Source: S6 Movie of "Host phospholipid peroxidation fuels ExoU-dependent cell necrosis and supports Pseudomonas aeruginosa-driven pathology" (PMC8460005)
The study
The authors infect mouse and human cells, mice and human bronchial organoids with P. aeruginosa that do or do not make ExoU, a phospholipase injected into host cells, and test which host processes matter for cell death.

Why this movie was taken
It is one of six matched conditions (uninfected, exoU-expressing or exoU-deficient bacteria, each with or without ferrostatin-1). Here, immortalized mouse bone marrow-derived macrophages lacking Nlrc4 (an inflammasome sensor that can respond to strains without ExoU) are infected with exoU-deficient bacteria at MOI 1, with 20 µM ferrostatin-1, an inhibitor of lipid peroxidation. Single panel: grey is the transmitted-light view of the cells; green is SYTOX green, used to report plasma membrane permeabilization (cell death). A time point label is printed at top left; one time point is 150 s, and there are 57 frames, so about 140 min. The delay between infection and the first frame, and the scale, are not stated.

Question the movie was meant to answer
Do macrophages become SYTOX-positive in this condition, and if so how many, and when?

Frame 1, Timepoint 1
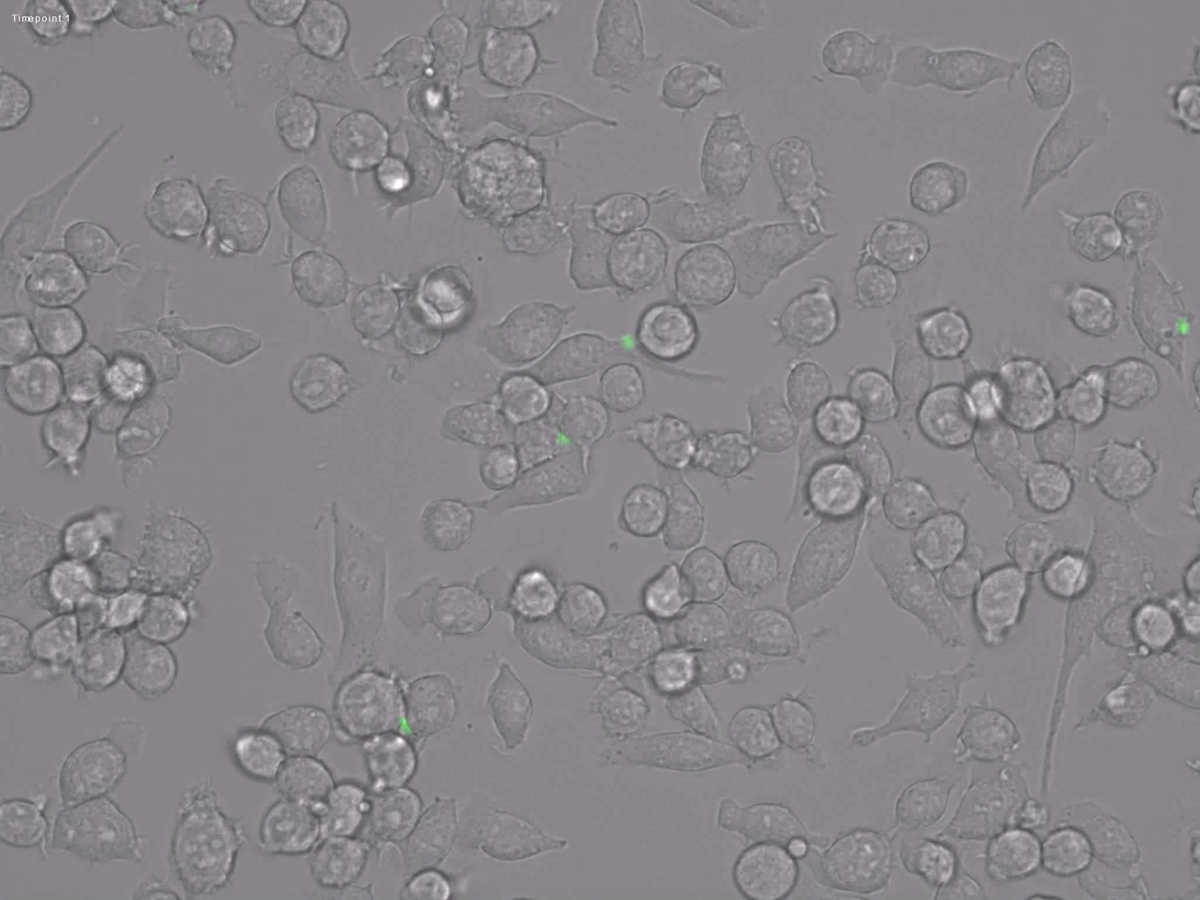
These macrophages start the recording with almost all their plasma membranes sealed: of well over a hundred cells, none has a SYTOX-filled nucleus. SYTOX cannot cross an intact membrane and brightens on binding nucleic acid, so a permeabilized cell should show a nucleus-sized signal. The small SYTOX spots here, four in the field and a weak one cut off by its edge, are much smaller than a nucleus and sit beside or against intact-looking cells, so they are probably DNA-containing remnants of cells that died earlier, some perhaps held or engulfed by neighbours.

The cells look like a healthy, mixed macrophage culture, some rounded and clustered, others spread or spindle-shaped with fine protrusions that serve adhesion and probing. Bacteria cannot be identified with confidence at this scale.

Macrophages normally engulf *P. aeruginosa*, while its type III secretion needle injects toxins into them. In other work, NAIP–NLRC4 senses needle proteins and flagellin and activates caspase-1 (PMC4078251), which opens gasdermin D pores; macrophages infected with *P. aeruginosa* need NLRC4 for IL-1β release (PMC10511713). Losing Nlrc4 removes that rapid death route, and these bacteria lack the phospholipase ExoU. Ferrostatin-1 additionally restrains lipid peroxidation. The movie therefore asks how much death remains from other toxins, other sensors or background loss, giving a baseline for judging ExoU-driven killing.

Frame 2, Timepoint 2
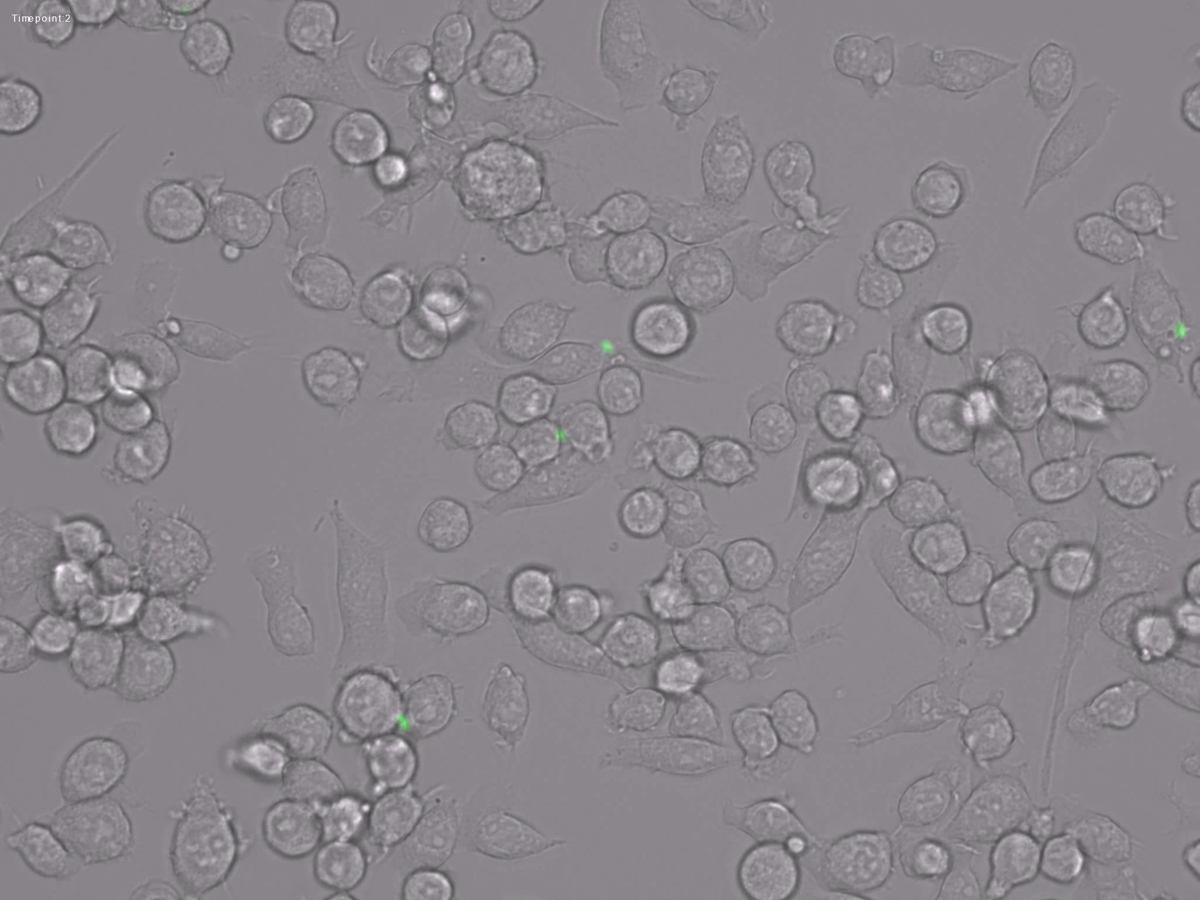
The macrophages remain sealed and motile over this 150 s step: no intact-looking cell has gained a nucleus-sized SYTOX signal. Several remodel their edges. In the crowded group, one rounded cell becomes oval and extends a thin process, while a neighbour changes from rounded to a stretched, highly refractile form. Next to the large granular cell, another macrophage develops a more ruffled outline. Such fast, local, varied changes probably reflect actin turnover and adjustment of adhesions. They do not look like the swelling and loss of internal contrast typical of lytic death, and they cannot show which cells have met bacteria.

One SYTOX-positive fragment, on the rear process of a spindle-shaped cell, shifts by less than half a cell diameter away from a round macrophage that stays put. The spindle-shaped cell's nucleus moves the same way by a somewhat smaller distance, so the fragment is probably being pulled along by a migrating cell rather than drifting as loose debris. The other fragments barely move. The one at the margin of an elongated cell keeps its place, consistent with attachment or uptake, though neither is proven.

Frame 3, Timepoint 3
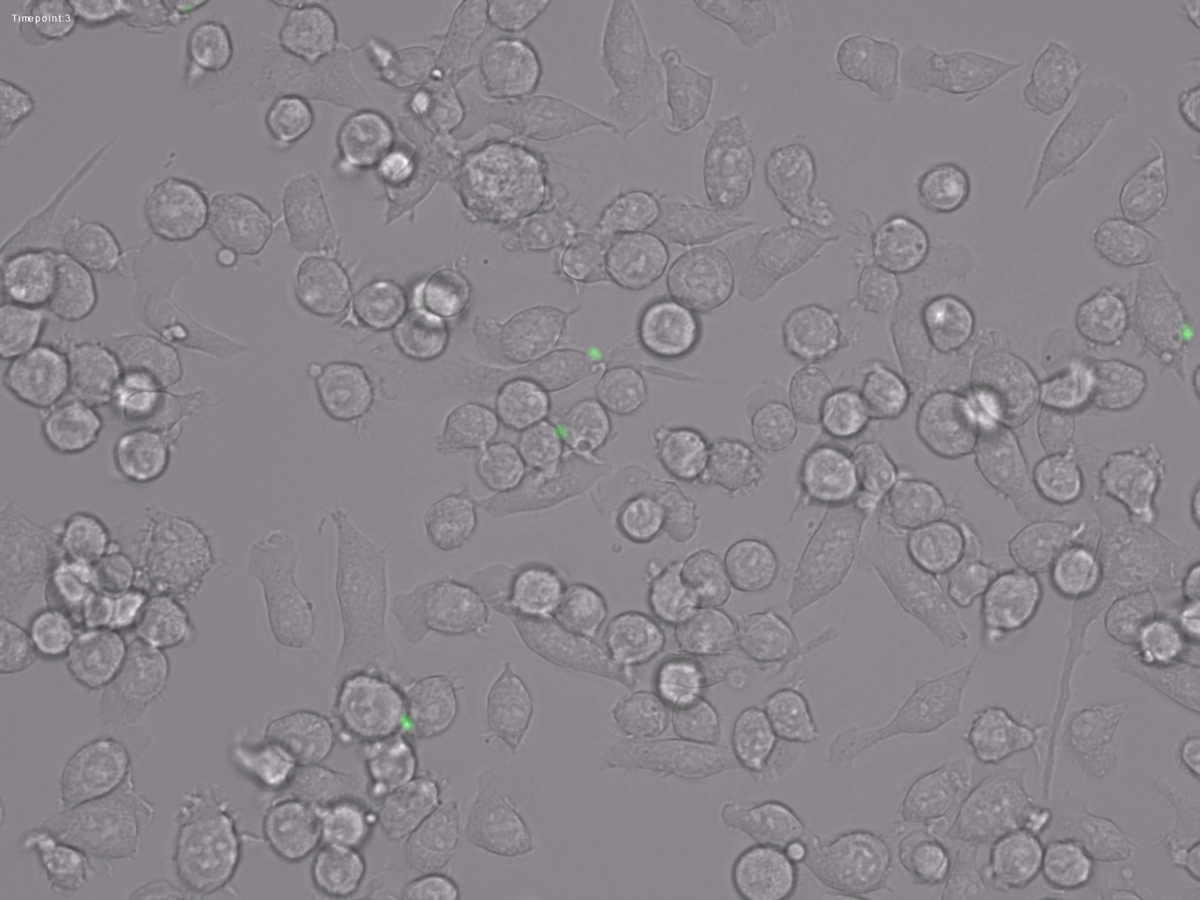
The macrophages keep their membranes sealed for another step, with no new nucleus-sized SYTOX signal, while they go on spreading and retracting. In one cluster, a rounded cell flattens into a thin, fringed sheet beneath its neighbours. Beside the large granular cell, the ruffled macrophage draws in and thins at its edge, and the flat cell next to it rounds up with a sharper border and a short basal process. Changes in both directions fit actin-driven protrusion, contraction and adhesion turnover. They need an energised, intact cell, and rounding alone is not evidence of death here.

The mobile SYTOX-positive fragment moves on in the same direction, and so do the spindle-shaped cell's nucleus and a small ring-like body beside the fragment, with little change in their spacing. The whole cell is therefore migrating with a remnant held at its rear, rather than passing the remnant along its surface. Uptake is unproven.

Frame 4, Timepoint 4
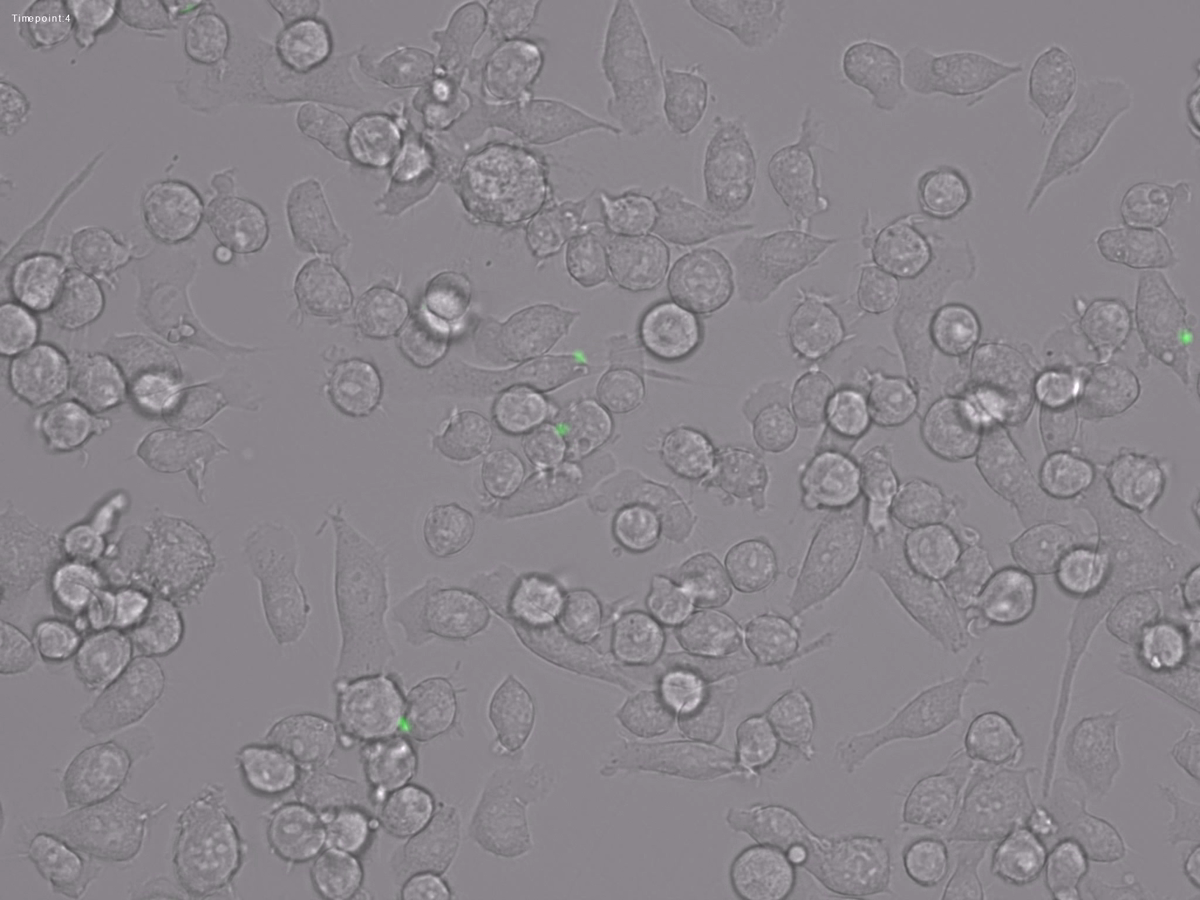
The macrophages remain sealed, with no new nucleus-sized SYTOX signal, and some change shape markedly within one 150 s step. In the left-hand cluster, a rounded, bright-edged macrophage flattens into an oval with a pointed process while its neighbour extends further from beneath a rounded cell. Nearby, an isolated macrophage loses its small side knob and becomes rounder, and another pushes out a thin-walled lobe. Spreading suggests actin-driven protrusion onto new adhesions. The lobe could be a bleb or a ruffle, but without SYTOX entry it is not evidence of lysis.

The spindle-shaped cell migrates on by about a third of a cell diameter, and its SYTOX-positive remnant and the ring-like body keep their places behind its nucleus. This strengthens the case that the cell carries the remnant at its rear.

Two short, dark rod-like objects lie just beyond a rounded macrophage in both frames. They are plausibly bacteria by size and shape, but hardly move and could be debris, so I cannot link any cell's behaviour to contact with bacteria.

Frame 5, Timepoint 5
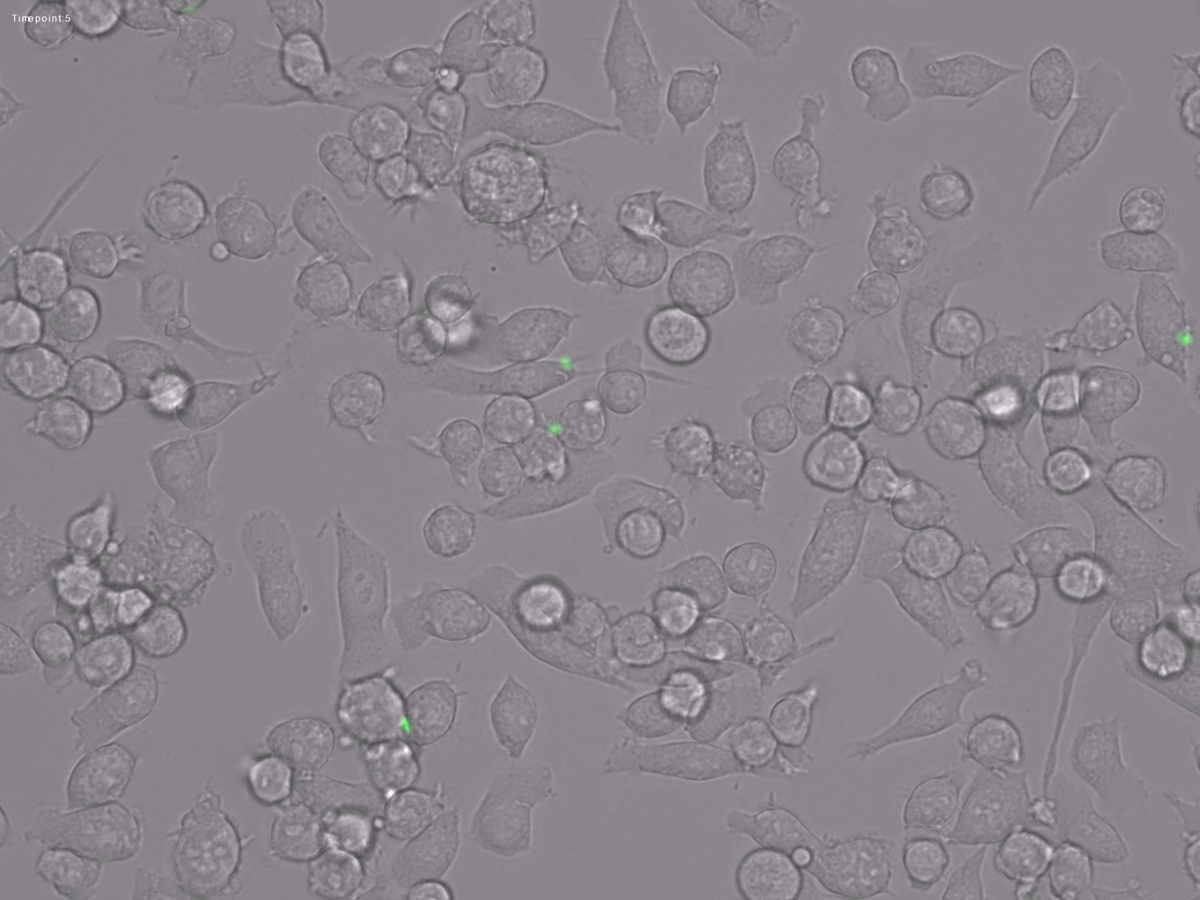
The macrophages stay sealed, with no new nucleus-sized SYTOX signal, even as remodelling is widespread across the culture. Below the large granular cell, one macrophage turns from smooth to jagged with fine projections, while its neighbour flattens from a rounded body into a paler, spread one. Elsewhere a cell with a bright tail draws it in and becomes compact, and a spindle-shaped cell forms a small rounded, ring-like tip on its process. That tip could be a ruffle, a forming uptake cup or a bleb, and nothing visible inside it settles which.

The cell carrying the SYTOX-positive remnant advances again, and the remnant and ring-like body stay at the rear of its body, where a thin tail still trails. Because they keep pace with the nucleus, forward migration of the cell explains the movement without needing flow along its surface, and it does not show uptake.

A short dark rod in open medium now appears as a dot nearby, as a bacterium turned end-on would, though debris could do the same.

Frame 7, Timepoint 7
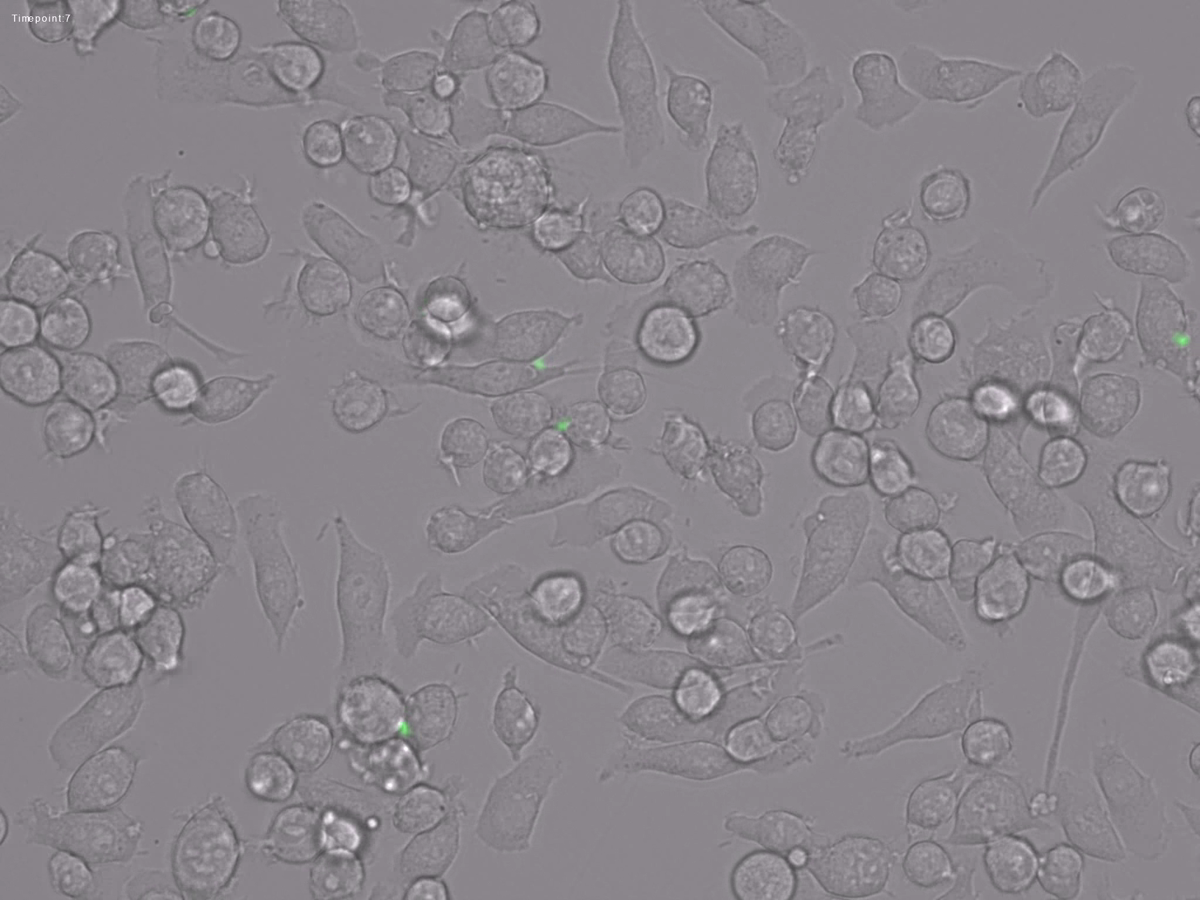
The macrophages still exclude SYTOX, with no new nucleus-sized signal over these two steps, but one now looks different from the rest. In the lower-left cluster, the cell beneath the SYTOX-positive remnant changes from fairly smooth to a body crowded with bright, rounded lobes or vesicles, a change that persists and becomes clearer. Blebbing from cortical contraction, as in apoptosis, or swollen vacuoles could produce this. With its membrane sealed, it is a candidate for later death, not a counted death.

Elsewhere, the jagged macrophage beside the large granular cell rounds into a compact, refractile body, leaving a thin process, while the knobbed cell near the top flattens into a ruffled sheet. These opposite changes again suggest adhesion and actin turnover.

The spindle-shaped cell keeps migrating, now squeezing beneath a neighbour, and its rear stretches into a broader tail beyond the mobile remnant. The remnant keeps its place behind the nucleus, so the neighbour's contact does not hold it back; uptake remains unproven. The dot in open medium is replaced by a short rod nearby, supporting a tumbling bacterium.

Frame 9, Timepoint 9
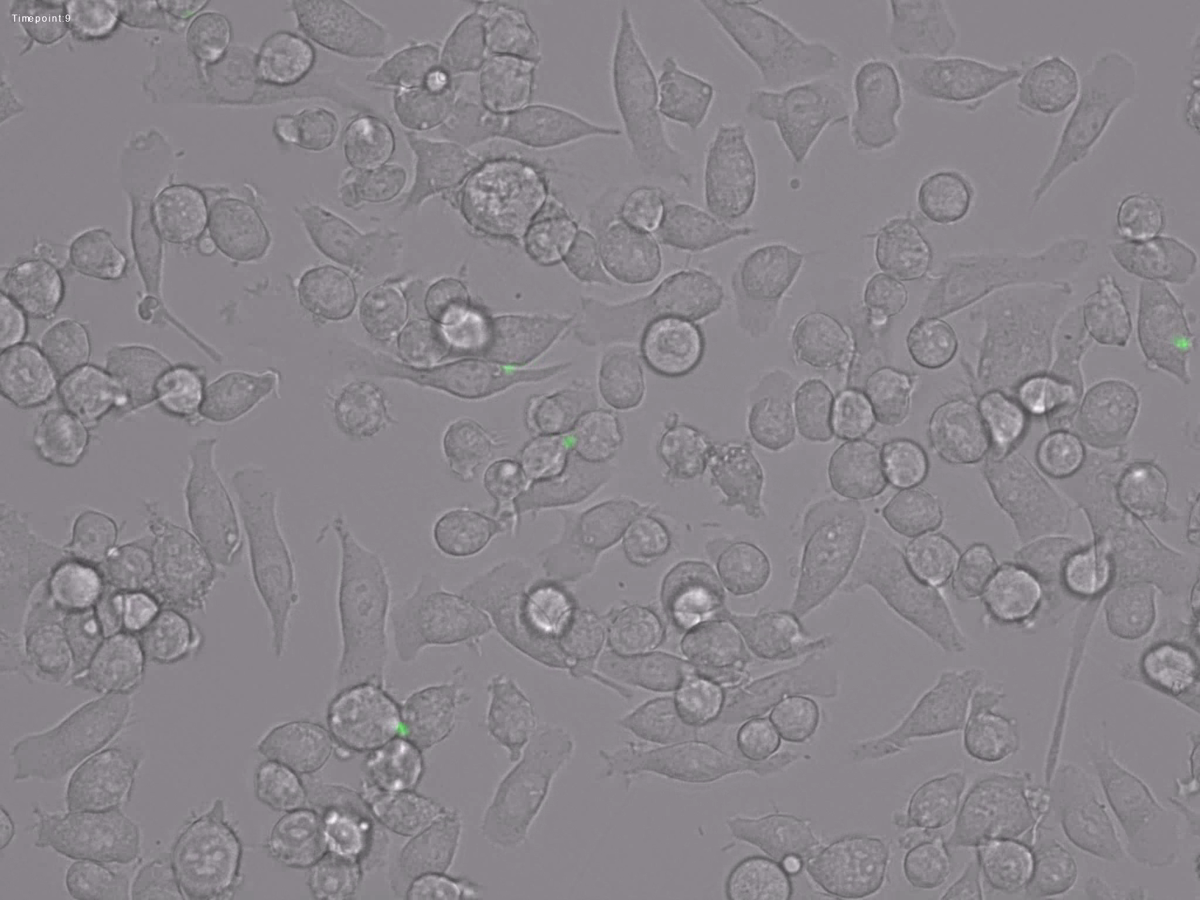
These macrophages still keep SYTOX out about 20 min into the recording, with no new nucleus-sized signal. The clearest new evidence is that rounding is reversible: the compact, refractile macrophage beside the large granular cell has flattened again, dimmed and settled against its neighbours. In the right-hand cluster, one of two refractile cells stretches, then becomes wedge-shaped against a neighbour. Near the top, a ragged, elongated cell spreads into a triangular sheet. Cortical contraction and renewed adhesion probably drive these cycles, rather than a march toward lysis.

The candidate cell beneath the SYTOX-positive remnant stays sealed. Its bright internal patches persist, but its outline is more compact and less lobed, so swollen vacuoles or ruffles now seem at least as likely as progressive apoptotic blebbing.

The spindle-shaped cell migrates on at about a third of a cell diameter per step, sliding beneath its neighbour with the mobile remnant still fixed behind its nucleus and a stretched tail trailing. Below the granular cell, a short rod gives way to a nearby dot, again compatible with a turning bacterium.

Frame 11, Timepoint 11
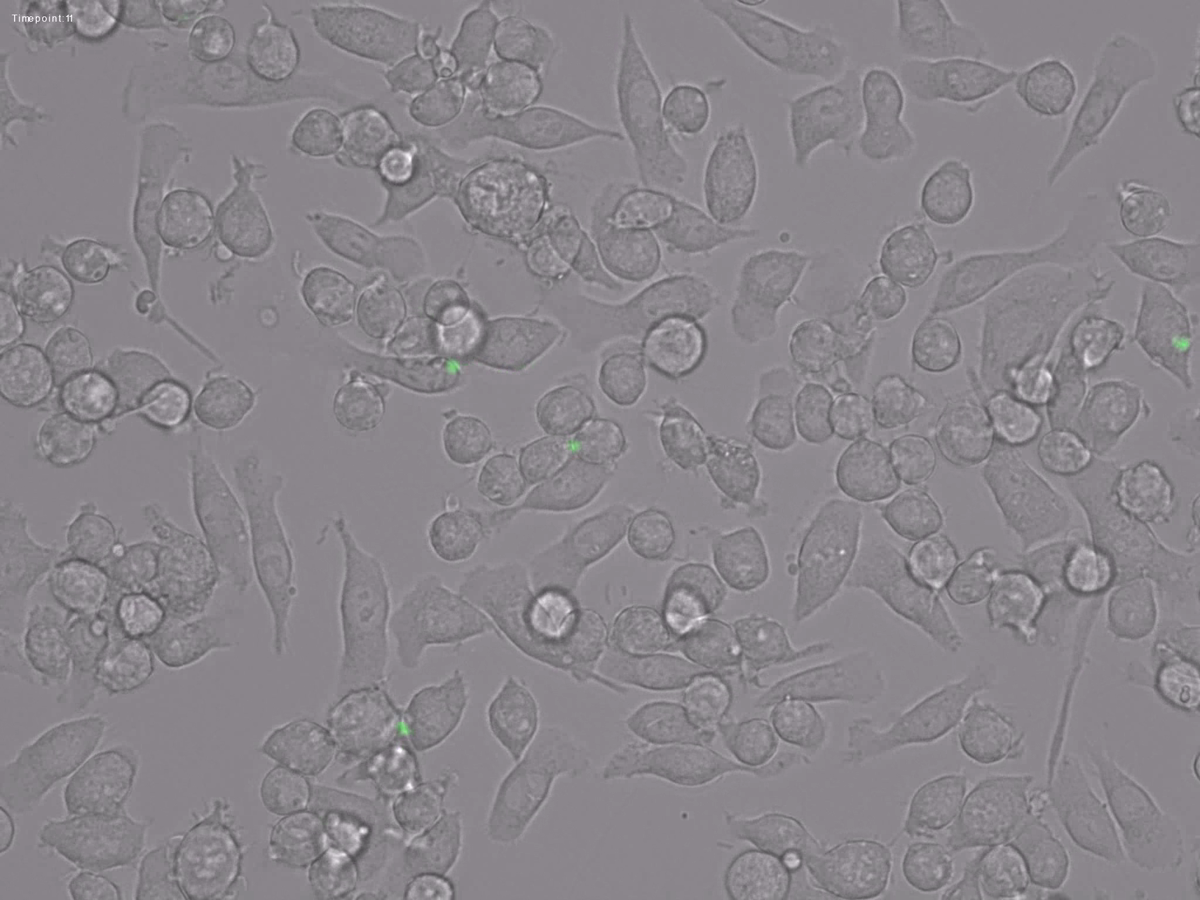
These macrophages still exclude SYTOX about 25 min into the recording, with no new nucleus-sized signal, and the spindle-shaped cell now shows a typical rear release. Its stretched tail withdraws within one step and the cell body lurches forward, moving about twice as far per step as before. The SYTOX-positive remnant makes the same jump and stays the same distance behind the nucleus, now at the blunt, withdrawn end. Release of rear adhesions and actomyosin contraction probably drive this, and the remnant is a passenger. It remains at the margin, so uptake is still unproven. Over these 25 min the cell has carried it about three cell diameters.

Other cells continue to change in both directions. Near the top, an angular macrophage rounds up, while beside the large granular cell a refractile neighbour flattens among overlapping cells. At the right, a smooth macrophage develops a scalloped edge, which could be ruffling or early blebbing.

The candidate cell beneath the other remnant becomes more irregular again and keeps its bright patches, but stays sealed. Its fluctuating outline does not show a steady progression toward death.

